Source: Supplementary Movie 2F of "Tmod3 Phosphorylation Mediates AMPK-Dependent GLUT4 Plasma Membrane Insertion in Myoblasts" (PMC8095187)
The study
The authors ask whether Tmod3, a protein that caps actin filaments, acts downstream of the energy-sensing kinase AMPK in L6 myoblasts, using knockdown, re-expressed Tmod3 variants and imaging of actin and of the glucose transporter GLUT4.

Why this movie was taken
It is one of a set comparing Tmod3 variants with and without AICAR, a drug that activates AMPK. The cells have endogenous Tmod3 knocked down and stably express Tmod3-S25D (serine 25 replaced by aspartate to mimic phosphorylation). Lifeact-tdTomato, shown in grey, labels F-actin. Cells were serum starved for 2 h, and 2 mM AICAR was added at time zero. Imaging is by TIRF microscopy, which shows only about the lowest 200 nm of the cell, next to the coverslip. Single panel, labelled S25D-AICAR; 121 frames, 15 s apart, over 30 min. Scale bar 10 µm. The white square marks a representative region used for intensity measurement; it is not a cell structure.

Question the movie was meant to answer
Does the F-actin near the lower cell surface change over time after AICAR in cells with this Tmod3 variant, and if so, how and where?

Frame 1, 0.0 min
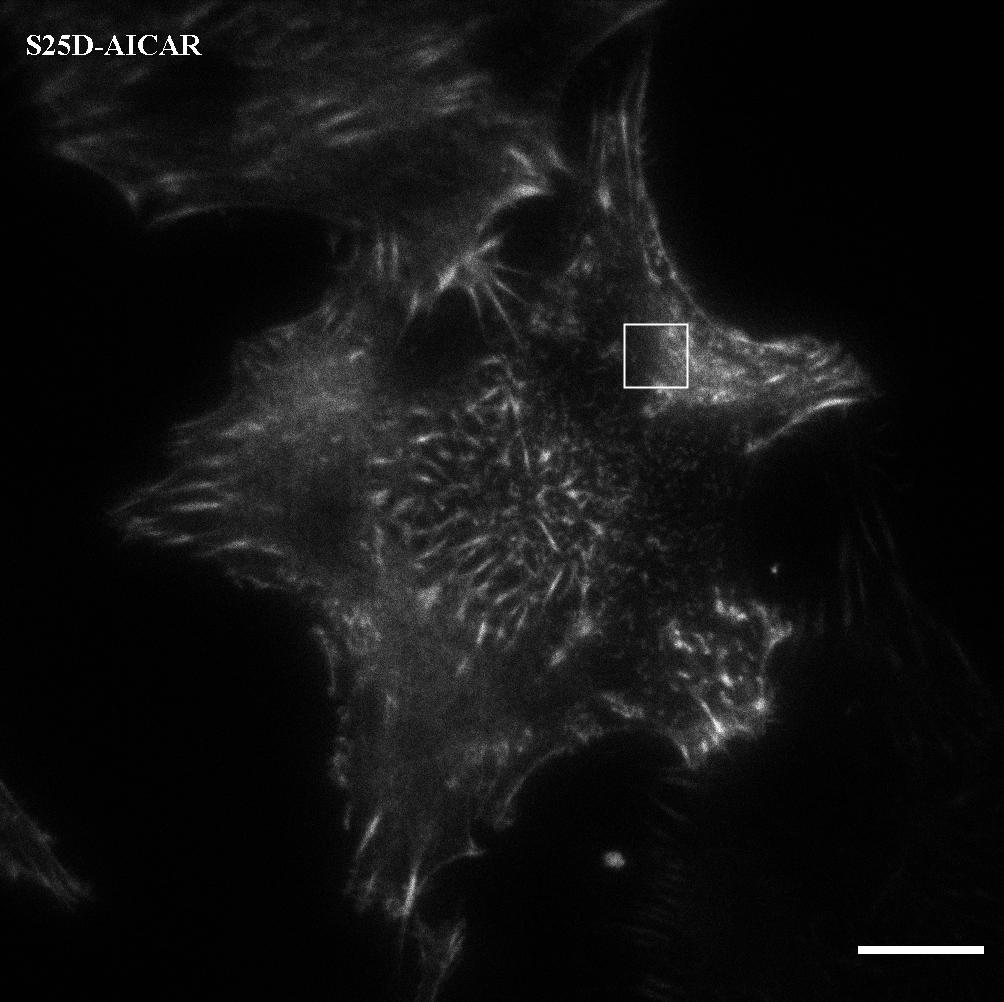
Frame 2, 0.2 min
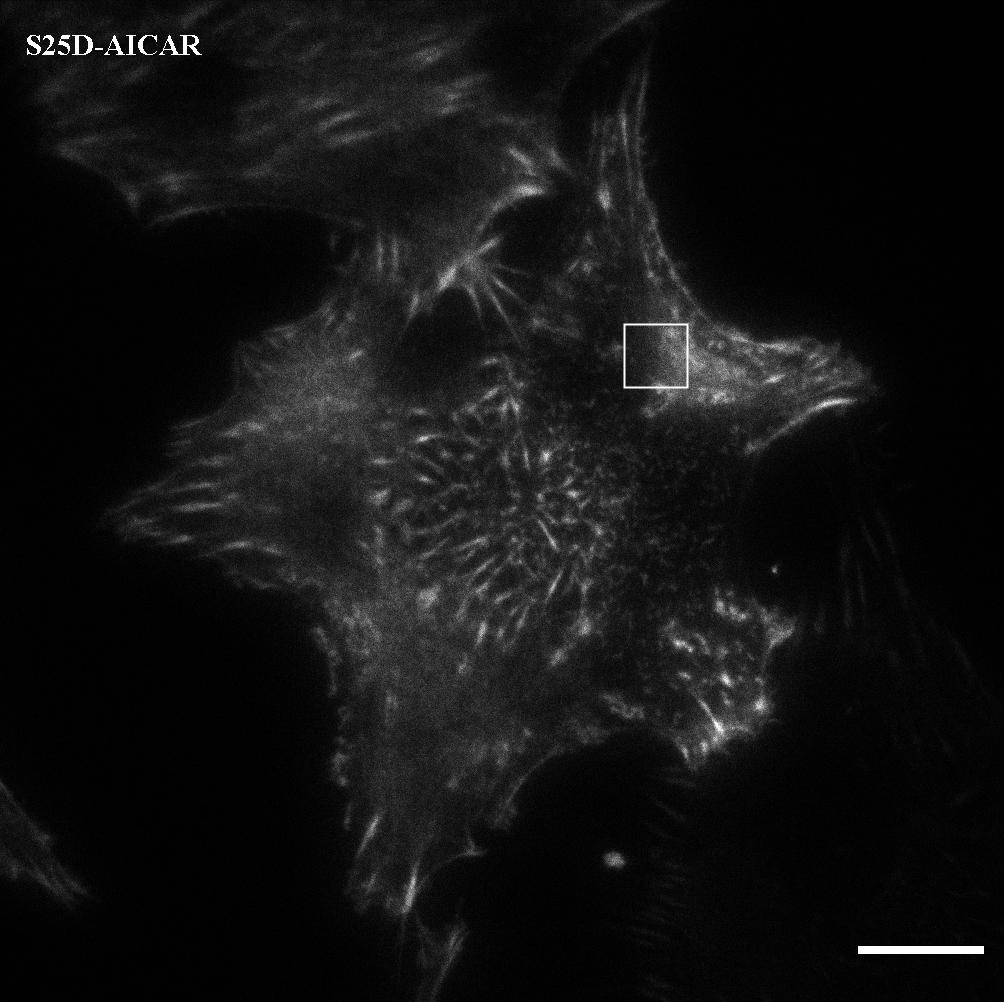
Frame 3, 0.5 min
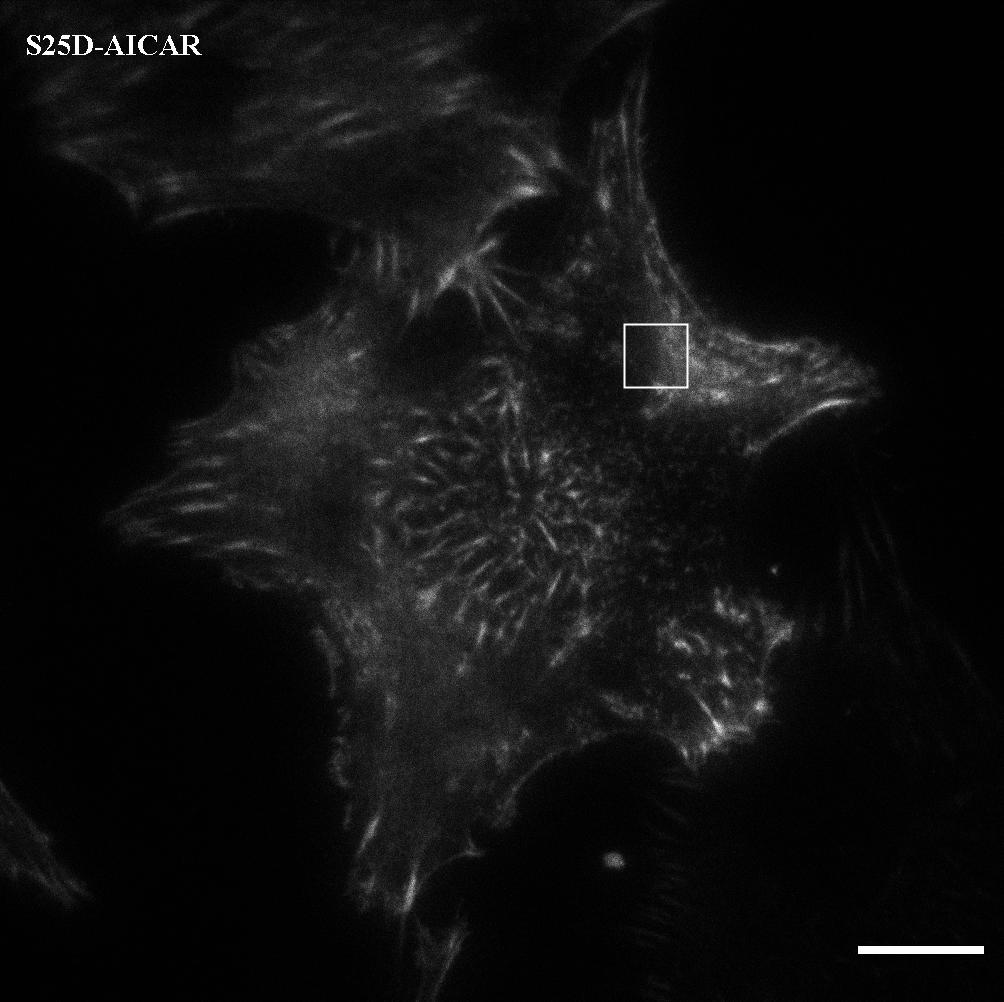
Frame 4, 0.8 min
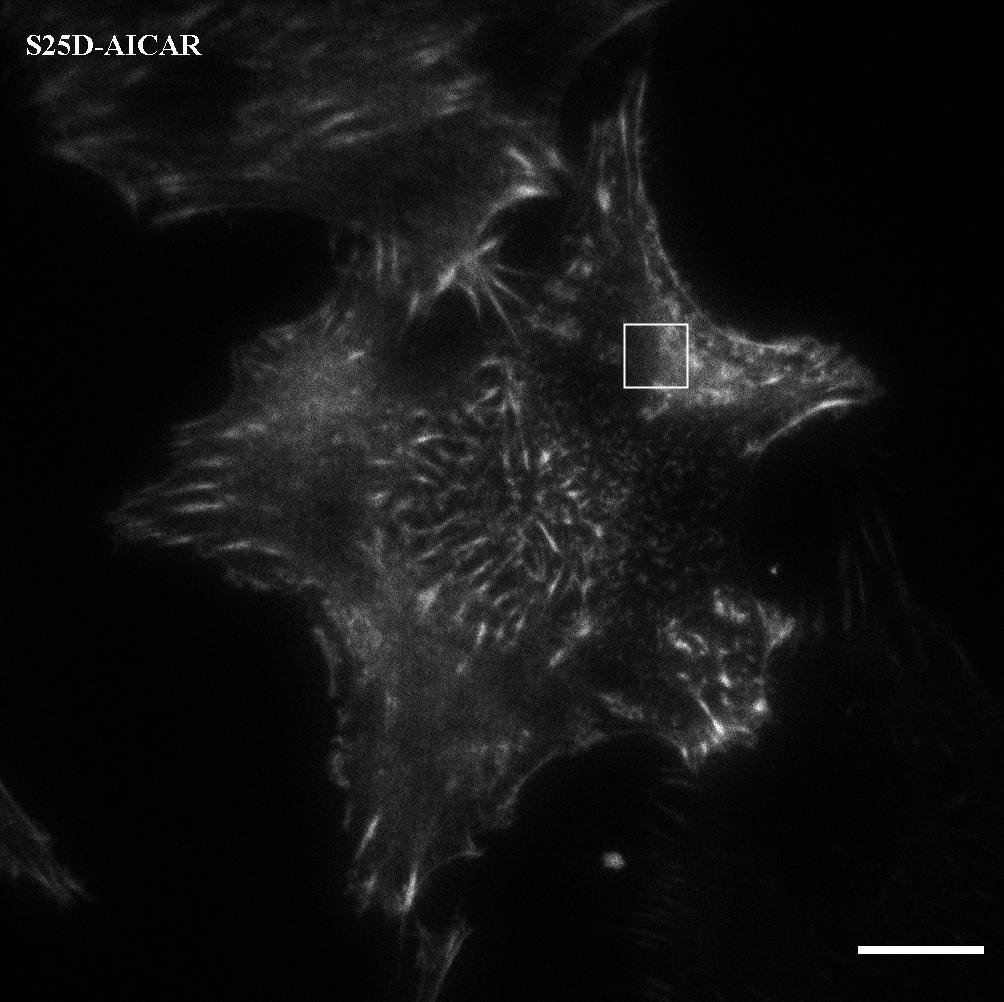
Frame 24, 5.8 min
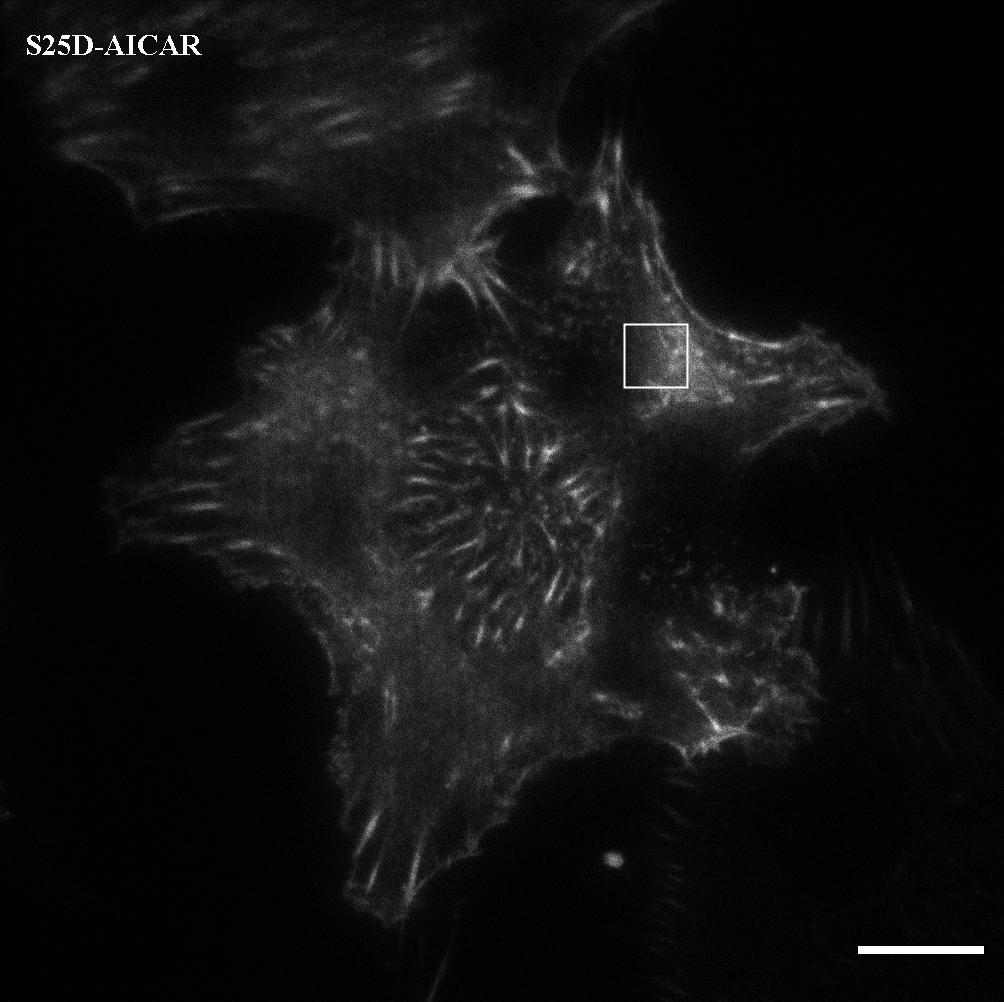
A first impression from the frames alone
Radial basal actin rosette keeps its territory for 30 min while its internal order changes. Seen: short separate bundles radiate within a roughly circular area about 18 µm across (judged against the scale bar). This area stays in place while the cell edge moves by several µm. Within it, order passes from many short radial bundles (0-8 min) to curved, linked filaments at lower right (from about 9 min), then to longer crossing bundles (19-23 min), then to short filaments and dots. Established: basal stress fibres usually span adhesions and are not arranged as an aster of short bundles. Inference: the size and central position suggest the nucleus presses the membrane into the TIRF field and templates the array. A specialised adhesive zone or an aster-forming actomyosin network is also possible. The background does not explain this structure, and it may be a site where pointed-end capping matters.

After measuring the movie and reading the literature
A wheel of actin beneath one myoblast
On the underside of one muscle precursor cell (1 of 6 movies opened), short actin bundles point toward a common hub in a patch about 18-20 µm wide that stays in place for 30 minutes while the bundles inside it partly rearrange; it may be an unusually orderly form of bundles already known to form under the nucleus, but the nucleus was not labelled.

The cause of this structure is untested: the movie has one actin channel, with no nucleus, adhesion or myosin label, and it shows one such cell.

What is seen is real. Under the centre of this Tmod3-S25D myoblast, short actin bundles point towards a hub like the spokes of a wheel. Scored in twelve sectors around the hub, 8-10 are radial for most of the movie, while a typical disc elsewhere scores near zero. No full wheel appeared in the five other movies opened (0 of 5). The contrast is not clean by every measure: by sector-median, fans elsewhere come close (0.59 here, 0.56 elsewhere in this movie, 0.53 in WT-AICAR), and a cruder score tied with the knockdown cell. Three of the five cells have a central zone of dots and short filaments, without radial order.

The patch keeps its place. Its equivalent diameter stays at 18-20 µm and its centre within 1.6 µm on either axis, while the left and lower edges move about 7 µm (the right arm moves only 1 µm). The outline is taller than wide. Inside, the fine pattern loses two-thirds of its correlation in 10 min, as do ordinary stress fibres next door, yet several spokes last nearly the whole movie. So rearrangement is partial and its rate ordinary.

The first reader's time course needs correction. Order does not decline after 8 min; it rises slightly to about 14 min, and only the lower-right sectors lose it. A phase of longer bundles is not supported. The final breakdown into dots is confounded by focus, although dots are visible in sharp late frames.

The likeliest reading is an orderly form of cortical stress fibres under the nucleus, published in U2OS cells, where about 80% assemble beneath the nucleus and end in adhesions (PMC7877910). Position and approximate size fit. The darker flank appears on only two sides, the patch seems larger than nuclei in Supplementary Fig. 3, and five other cells lack a wheel, so a nucleus alone cannot be sufficient. HeLa actin stars are about four times smaller (PMC5316839).

The array is present in the first frame, so the movie does not link it to AICAR, S25D or pointed-end capping. The source paper measures mean intensity; Fig. 5D includes this cell without resolving the spokes, and Supplementary Fig. 5 plots intensity.

What is left as new is the wheel-like order in one myoblast. Labelled nuclei and blind scoring of many cells would show whether it is a rule or a curiosity.

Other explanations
(a) Self-organised actin star or aster not templated by the nucleus (20%). For: hub, radiating arms. Against: HeLa stars average about 5 µm (PMC5316839) against 18-20 µm; many bundles are separate and stop short of the hub. (b) Specialised adhesive zone, podosome rosette or muscle-type superstructure (15%). For: compact separate elements. Against: spokes, not a ring of dots; no expansion over 30 min. (c) Tmod3-S25D or AICAR-specific capping structure (5%). For: the only wheel is in the S25D-AICAR cell. Against: n=1, present at frame 1, 0 of 1 in S25D-Control. (d) Artefact or chance alignment of short bundles picked because it looked striking (5%). For: chosen post hoc, and fans elsewhere score nearly as high by median (0.56, 0.53). Against: more sectors radial than anywhere else searched, stable over most of the movie. Focus does affect the late frames.

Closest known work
Nearest, opened in passages: PMC7877910, 'cortical stress fibres', thin, shorter than the nucleus, anchored in focal adhesions at both ends, formed by myosin IIA pulses, ~80% beneath the nucleus (101 fibres, 19 U2OS cells). Same: place, size, dynamic bundles in TIRF. Left as new: a whole wheel with an off-centre hub in a myoblast (1 cell), and its fixed territory. PMC13248771 (opened, passages): subnuclear adhesions joined by F-actin and LINC to the nucleus in WI38 cells; differs by softening gels and no radial order in passages read. PMC5316839 (opened, passages): actin vortices, stars, asters in HeLa; differs by about 5 µm size, Arp2/3 dependence and early adhesion. PMC4370635 (abstract opening only): ventral podosome-like actin rosettes that expand outward in breast cancer cells. PMC4714978 (abstract opening only): AMPK acts on stress fibres through VASP, a route not involving Tmod3.

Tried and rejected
Whole-disc radial score: best centre fell at the grid boundary and shTmod3-AICAR tied at 0.48; replaced by a 12-sector score, chosen after seeing that failure. Sector-median still separates weakly (0.59 against 0.56 and 0.53). Longer-bundle stage: no support. Special turnover: rejected, since stress fibres in the neighbouring cell decorrelate similarly (0.35 against 0.32 at 10 min). Complete spoke replacement: withdrawn, since several bundles persist in kymographs. Dark ring all round: rejected, two sides only. Drift, saturation and consecutive duplicates: excluded. Contrast of the top cell is a weak focus control because that cell reorganises.

